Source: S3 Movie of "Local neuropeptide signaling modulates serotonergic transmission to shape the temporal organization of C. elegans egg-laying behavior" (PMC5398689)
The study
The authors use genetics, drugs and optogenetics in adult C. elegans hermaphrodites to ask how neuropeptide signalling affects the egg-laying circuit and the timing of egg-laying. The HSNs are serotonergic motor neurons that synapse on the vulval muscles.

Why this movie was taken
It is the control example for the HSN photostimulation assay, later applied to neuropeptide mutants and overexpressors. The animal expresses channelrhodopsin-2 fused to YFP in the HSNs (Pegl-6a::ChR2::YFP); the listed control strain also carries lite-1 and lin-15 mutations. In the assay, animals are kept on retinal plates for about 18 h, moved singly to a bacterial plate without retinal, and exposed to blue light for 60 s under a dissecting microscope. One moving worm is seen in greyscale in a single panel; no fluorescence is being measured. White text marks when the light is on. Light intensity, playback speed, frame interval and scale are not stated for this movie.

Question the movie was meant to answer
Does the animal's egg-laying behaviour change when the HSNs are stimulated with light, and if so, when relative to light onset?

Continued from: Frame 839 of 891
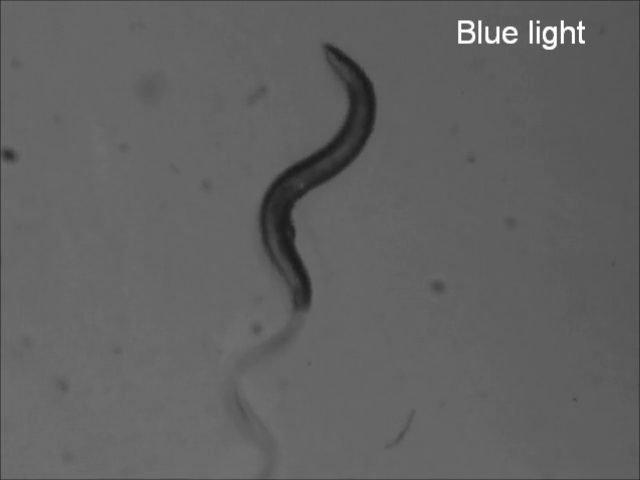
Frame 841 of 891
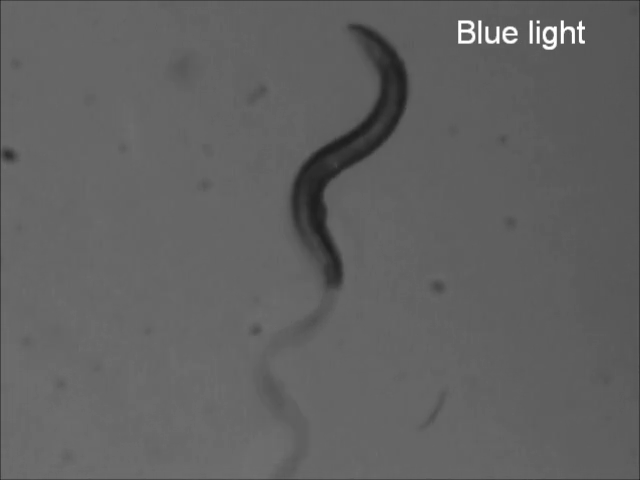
The HSNs remain under stimulation, but the vulval muscles expel nothing more in this very short interval. Nearly all the displacement is the plate being moved. The second deposit shifts with the agar and still sits against the inner flank behind mid-body, and no new bump appears ahead of it. The moving plate blurs this frame, so the deposit's smoother outline says nothing about egg number, and the count stays open until the worm crawls clear.

The locomotor circuit continues the head bend that followed the pause: measured against the plate, the nose tip curls further into the anterior bend while the main bends and tail hardly move. Because the deposits mark the opposite flank as ventral, this bend is dorsal, so dorsal head muscles are probably shortening as ventral ones relax. The interval is too brief to judge crawling speed.

The spot behind the tail again ignores the plate's motion, supporting optical dust rather than an egg.

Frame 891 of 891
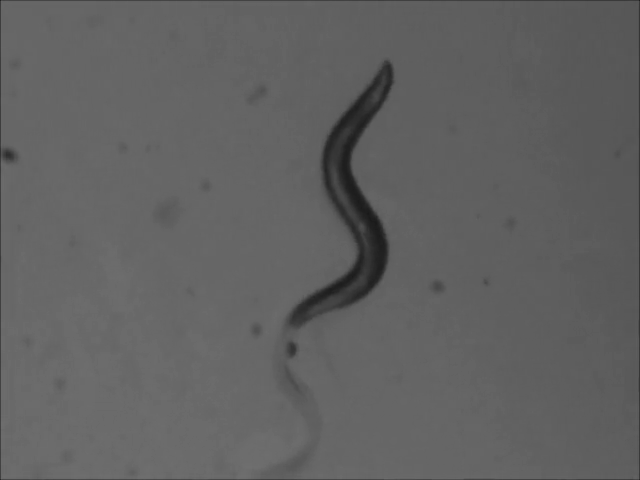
The HSNs lose their stimulus in this interval, as the light-on text disappears between frames 869 and 871, and the vulval muscles expel nothing more before the movie ends. ChR2 should close almost at once, though released HSN transmitters could act for longer, and the remaining stretch is too brief to show that laying has stopped.

The worm crawls about a third of its length, leaving the second deposit exposed in its groove and confirming laid egg material. Now clear of the body, it is an oval about a twentieth of the worm's length, much like the first and the size expected of a single egg; a faint notch in its outline is too slight to show a pair. The dorsal head bend gives way to a ventral one, the neck follows, and crawling continues without visible reversal through both a plate shift and light-off.

Overall, this worm laid nothing visible during the baseline, then released two separate deposits after a delay under light. That fits HSN drive raising vulval muscle excitability, although one animal without a no-retinal comparison cannot exclude a coincidental spontaneous burst.

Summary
Egg-laying in this worm depends on HSN motor neurons that, from other work, excite the vulval muscles, which open the vulva and expel eggs stored in the uterus. Body-wall muscles meanwhile drive crawling through bends passed from head to tail. Before light, the worm crawled mainly forward, with one short reversal (about frames 81-117) and a brief hesitation near frame 287, and laid nothing visible. The light-on text appeared between frames 449 and 451, when ChR2 should have begun depolarising the HSNs.

The vulval muscles stayed visibly silent at first, then expelled a deposit at mid-body between frames 583 and 585. It stayed put on the agar, emerged behind the tail by about frame 653 and lay in the groove until it left the field. A second deposit appeared on the same flank between frames 781 and 783, and the worm left it exposed by frame 891. Under light, crawling continued without a clear reversal and was no faster than just before, nearly stopping shortly after the second release. The text disappeared between frames 869 and 871, and no further laying followed. HSN firing and muscle contraction are inferred from the expelled eggs.

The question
Yes, egg-laying changed: none was visible before light, and two separate deposits followed during it. The first came about 134 frames after onset, the second about 332, near four-fifths of the way through the 420-frame light period. If that period is the protocol's 60 s at constant playback, the delays were very roughly 19 s and 47 s.

The order and frame delays are clear; the delays in seconds rest on that assumption. Each deposit is about a twentieth of the worm's length, the size of one egg, so two eggs are likely, though the count is not certain. One worm, without a no-retinal or no-light control, cannot exclude a coincidental spontaneous burst, and the post-light stretch is too short to show that laying stopped. In other work, worms with ChR2 in the HSNs lay within seconds of blue light only if given retinal; the same promoter also acts in a few neurons outside the egg-laying circuit (PMC6363226).

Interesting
1. Both deposits appeared on the inner side of a body bend. In other work, the vulval muscle activity that expels eggs is phased with the body bend, starting as the vulval region moves from relaxed toward ventral contraction (PMC5142809). These two events fit, but two are too few to show phasing. Test: score bend phase at many layings, with vulval-muscle calcium imaging.

2. Crawling slowed around both releases, in different ways: pace roughly halved just before the first and recovered at once, but nearly stopped only after the second (about frames 791-815). In other work, locomotion slows about a second before release and recovers immediately, probably through the VC neurons (PMC5142809), whereas HSN activity itself promotes faster movement (PMC10081309). Dips and a reversal also occurred here without laying, so confidence is low. Test: track speed around many eggs, comparing HSN stimulation with and without retinal, and in sterile worms.

3. Sustained light produced separate releases about 198 frames apart. HSN drive probably sets muscle excitability, while discrete contractions and egg supply to the vulva time each release. The gap is clear, its cause uncertain. Test: image vulval-muscle calcium and uterine eggs together during constant light, varying egg load, and count the eggs at higher magnification.

